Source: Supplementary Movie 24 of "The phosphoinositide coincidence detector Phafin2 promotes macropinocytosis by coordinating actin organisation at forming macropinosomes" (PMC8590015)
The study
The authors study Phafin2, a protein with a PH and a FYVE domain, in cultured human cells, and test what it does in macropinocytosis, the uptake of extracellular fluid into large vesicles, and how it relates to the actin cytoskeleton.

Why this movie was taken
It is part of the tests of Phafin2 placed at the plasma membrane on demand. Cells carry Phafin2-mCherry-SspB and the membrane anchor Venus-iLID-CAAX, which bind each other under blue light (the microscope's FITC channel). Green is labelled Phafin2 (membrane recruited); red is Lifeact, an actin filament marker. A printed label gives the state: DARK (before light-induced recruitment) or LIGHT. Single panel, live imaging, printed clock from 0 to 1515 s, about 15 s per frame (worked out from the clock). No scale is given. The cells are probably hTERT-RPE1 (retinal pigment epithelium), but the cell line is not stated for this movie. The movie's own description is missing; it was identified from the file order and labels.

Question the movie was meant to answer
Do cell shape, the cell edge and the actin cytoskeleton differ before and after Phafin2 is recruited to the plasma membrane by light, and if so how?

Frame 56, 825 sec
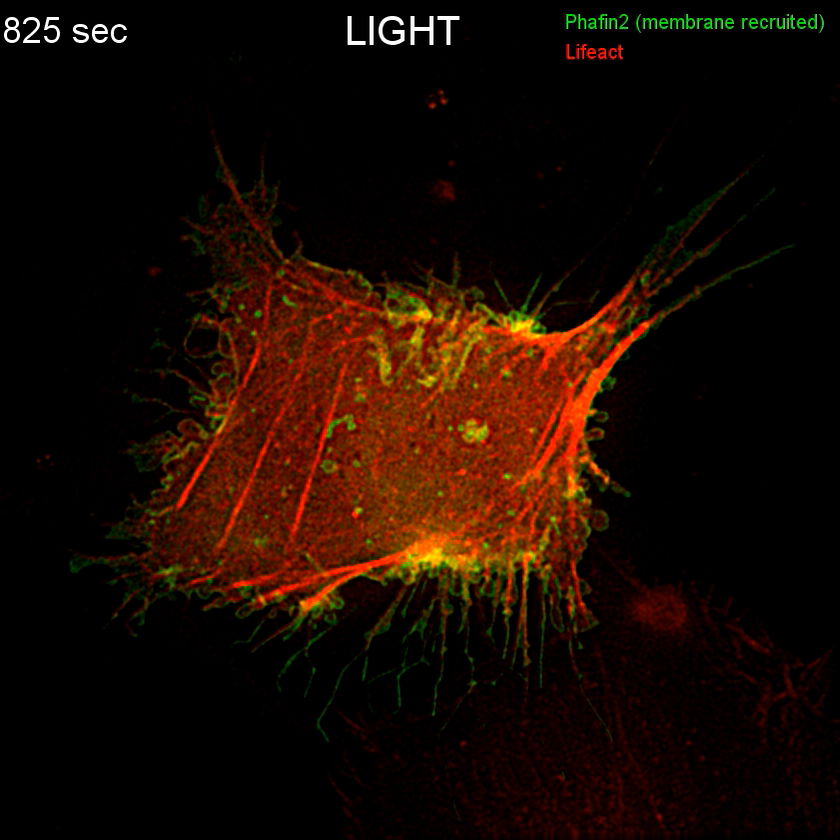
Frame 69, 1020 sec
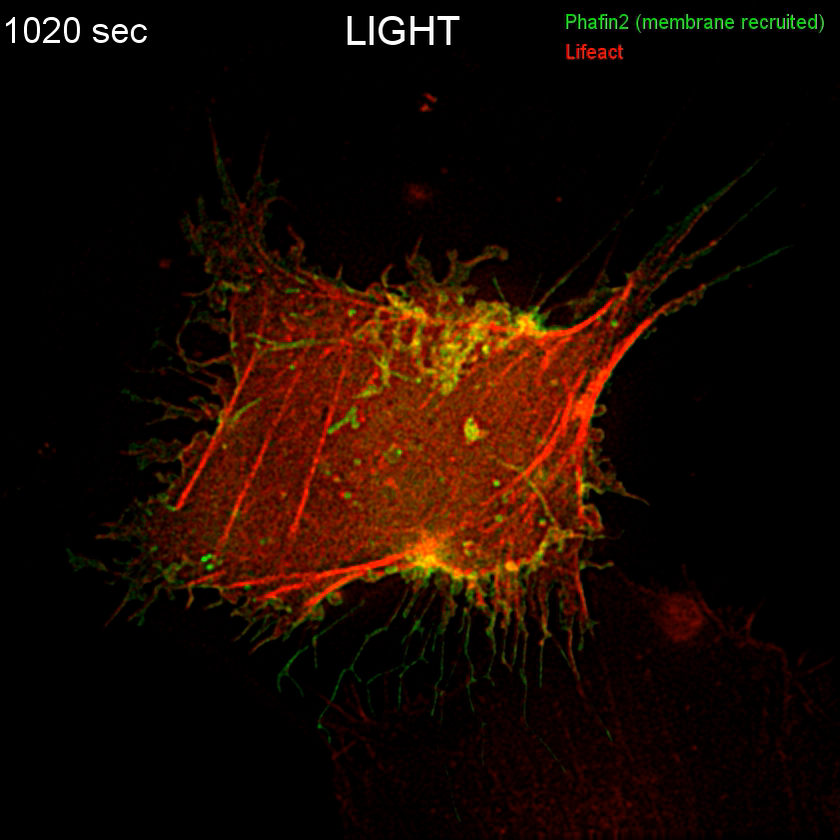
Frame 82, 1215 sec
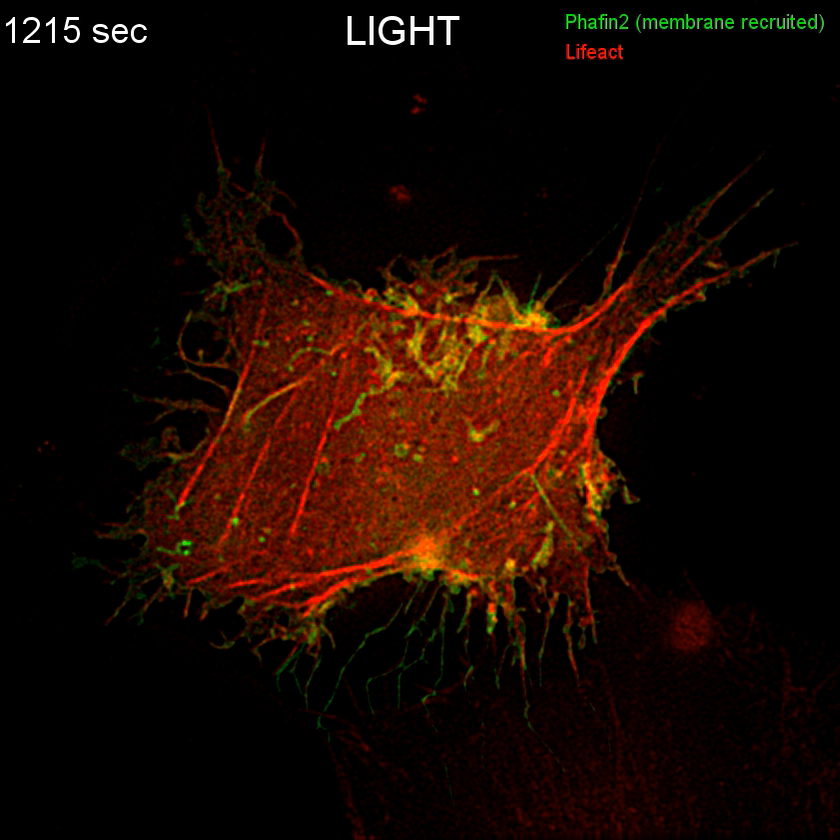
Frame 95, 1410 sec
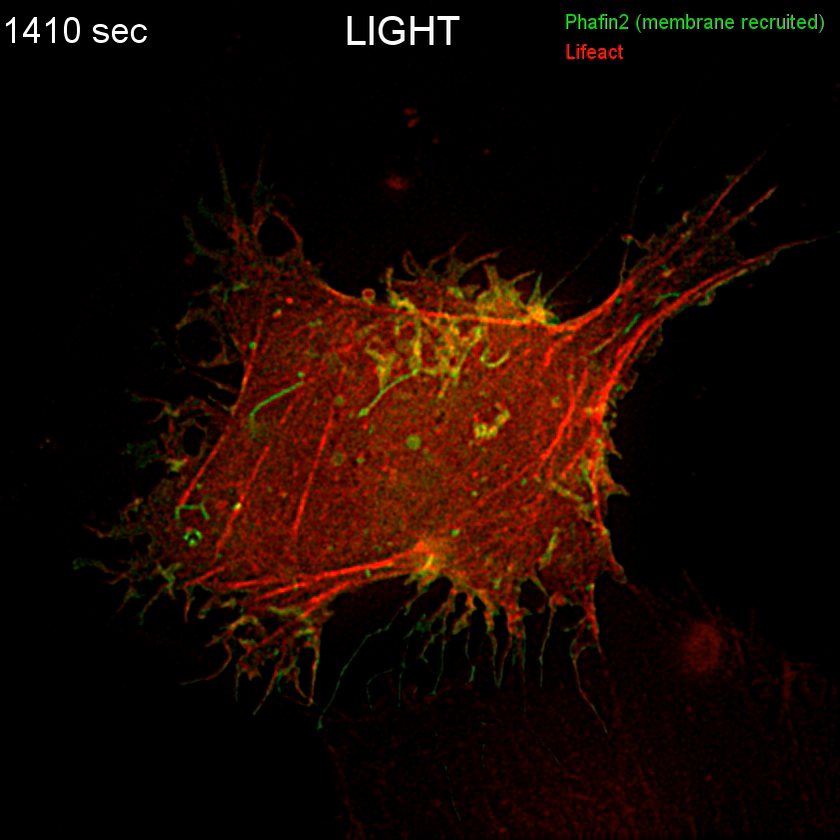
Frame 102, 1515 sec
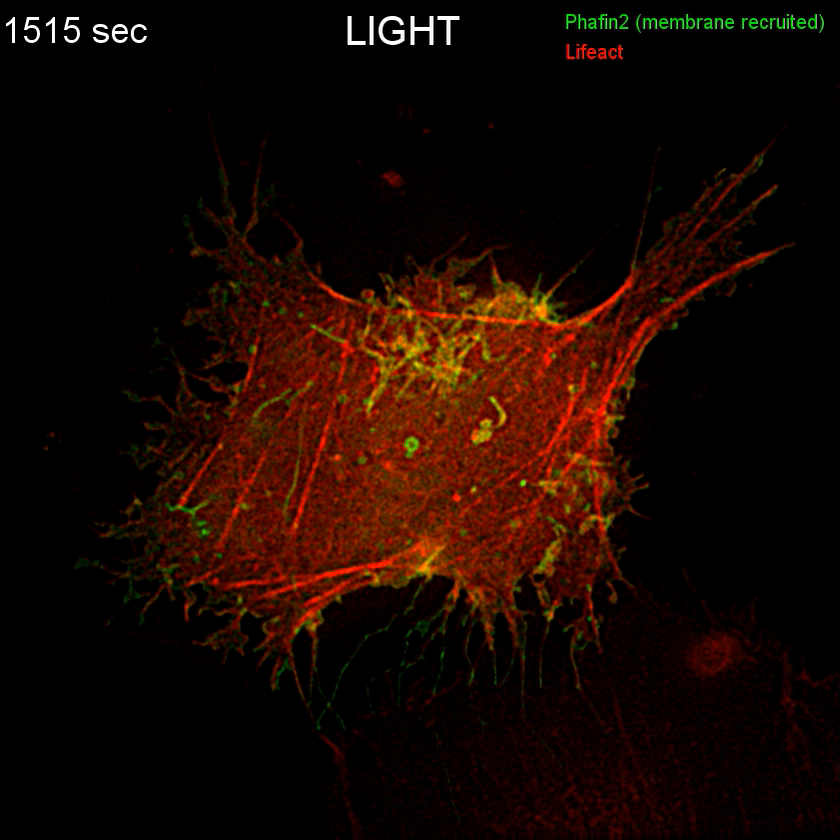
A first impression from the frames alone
Long, thin Phafin2 tubules or creases with little Lifeact appear inside the cell outline minutes after recruitment. Seen: a chain of Phafin2 rings near the central stress fibres (825-855 s) is followed by a thin Phafin2 strand running from that place toward the upper fold network (about 930-1035 s). The strand persists to the end. More strands form elsewhere, and several lose or lack Lifeact. Before light, only one short Phafin2 tubule was visible, beside the flank bundle. Known: Phafin2 has been reported to recruit JIP4 and promote recycling tubules on macropinosomes. Inference: Phafin2 held on plasma membrane or on surface-connected folds might recruit the same motor adaptor and draw tubules out along microtubules. That would be a second effect, separate from blebbing. Plain dorsal creases or relabelled recycling tubules are the main alternatives.

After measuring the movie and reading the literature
Late membrane tubules after Phafin2 recruitment to membrane
In one cell, 7 to 12 minutes after light pins Phafin2 to the cell membrane, thin branching tubes carrying it appear inside the cell, and one cell treated with a chemical recruiter shows them too; similar tubes occur in a cell where nothing was forced, so Phafin2 may only be lighting them up.

What is missing comes first. No movie opened has a recruitable tag lacking Phafin2, a JIP4 or microtubule label, or a surface-access dye, so cause is untested, and the evidence is one cell in this movie plus one in another.

The event is real. Phafin2 forced to the plasma membrane makes this cell bleb and retract. In a fixed interior region, long green lines were undetected in the dark, nearly absent in the first 7 minutes of light, then reached about 170 pixels per frame between 960 and 1110 s. Synthetic strands of similar brightness were found 38/40 times in dark and 40/40 in early-light frames. Phafin2 is already on the membrane by about frame 23, so the delay is not simply the label arriving.

At least four strands were measured. One is a short hook that meets a projection of the surface folds, separates and rejoins. A Y-shaped strand lengthens 45 pixels in 15 s; another retracts and re-extends. This suits tubules better than creases, though focus changes cannot be excluded. Lifeact is low: 12% above flank, against 5% at displaced positions and 120% on stress fibres. Only the central strand truly lacks it.

Other movies cut both ways. In the rapamycin movie a late strand carries Phafin2 and the Lyn anchor, supporting surface-derived membrane and arguing against blue-light damage. Yet the whole-region anchor count there is no higher late than in the first frames, a faint strand is visible before rapamycin, and Movie 1, without forced recruitment, has 2-10 marker-positive elongated objects in every sampled frame. Movie 22 lacks strands but is short; deltaC Movie 21 lacks them.

The authors' text and Fig. 7 do not mention the strands. Supplementary Fig. S6a shows branched internal deltaC strands after latrunculin, apparently without comment. That fits membrane tubulating when cortical actin is lost, but is one image.

I therefore favour plasma-membrane-derived or young macropinosome tubules, of a kind these cells already make, brightened by anchored Phafin2 and perhaps increased as the cell retracts. Active pulling through JIP4 remains possible: Phafin2 brings JIP4 to mitochondria and both drive macropinosome tubules. Surface-derived tubules from unclosed cups are known after Rac1 switching. New is only their late appearance after forced recruitment, in two cells.

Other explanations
1. Recruited Phafin2 actively drives tubules through JIP4 and motors, about 18%. For: late onset in 2 cells with different recruitment systems; Phafin2 alone brings JIP4 to mitochondria; ends move both ways. Against: JIP4 and microtubules unseen; published JIP4 tubules arise from actin-rich parts of PtdIns3P-positive macropinosomes; similar tubules without forced recruitment; a faint anchor-marked strand seen by eye before rapamycin, frames 147-151 (not picked up as long by the detector); no strands in Movie 21.
2. Ordinary endosomal recycling tubules using the FYVE domain, about 12%. For: a Phafin2 tubule exists before light; some small strands in Movie 23 are greener than the anchor. Against: the long Movie 23 strand carries the anchor; upper strands merge with folds.
3. Creases of the upper or lower surface from contraction, about 7%. For: the cell retracts; strands meet folds. Against: Y-branches, knobs, reversing ends. No z data.
4. Blue-light damage or focus drift, about 3%. Against: Movie 23 uses rapamycin; stress fibres stay sharp.
Noise, splicing and bleed-through from stress fibres are excluded for the main strands.

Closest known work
Nearest, PMC8325962 (passages opened): Phafin2 recruits the motor adaptor JIP4, including to mitochondria by rapamycin, and the two promote macropinosome tubules in RPE-1. Same: protein and tubules. Differs: I found no plasma-membrane recruitment in the passages read; tubules come from actin-rich, retromer-marked subdomains.
PMC8203412 (passages opened): when optogenetic Rac1 is switched off in macrophages, unclosed cups become long Rab10 tubules, reached by FM4-64 and moving along microtubules. Same: surface-derived tubules. Differs: Rac1 and cell type.
PMC8590015 (source, opened): collapse tubules in knockout cells; S6a strands.
PMC13213987 (abstract only): transient invaginations at bleb bases; different place and form.
PMC5537229 (abstract only): surface-derived tubules controlled by PI(4,5)P2 and Rac1/ROCK1.
Left as new: only the late appearance of anchor-carrying, Lifeact-poor tubules after forced plasma-membrane recruitment of Phafin2, in 2 cells.

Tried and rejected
A ridge count with a moving mask was contaminated by blebs and replaced by a fixed region. A first synthetic control found only 56/100; it was redrawn with graded brightness. Two per-strand scripts failed and were rerun successfully. In Movie 23 vesicle clusters gave 19 px per frame of red lines before rapamycin (frames 1-50), about the same as the 21 px after (351-372), so the whole-region red count does not show an increase; only the local strand measurement and the green count (0 in frames 201-335, 36 px in 351-372) do, and the green count before rapamycin is masked by cytosolic signal. The claim that strands lack Lifeact was narrowed to 'little'. A search for tubules from iLID-CAAX recruitment alone returned no match.

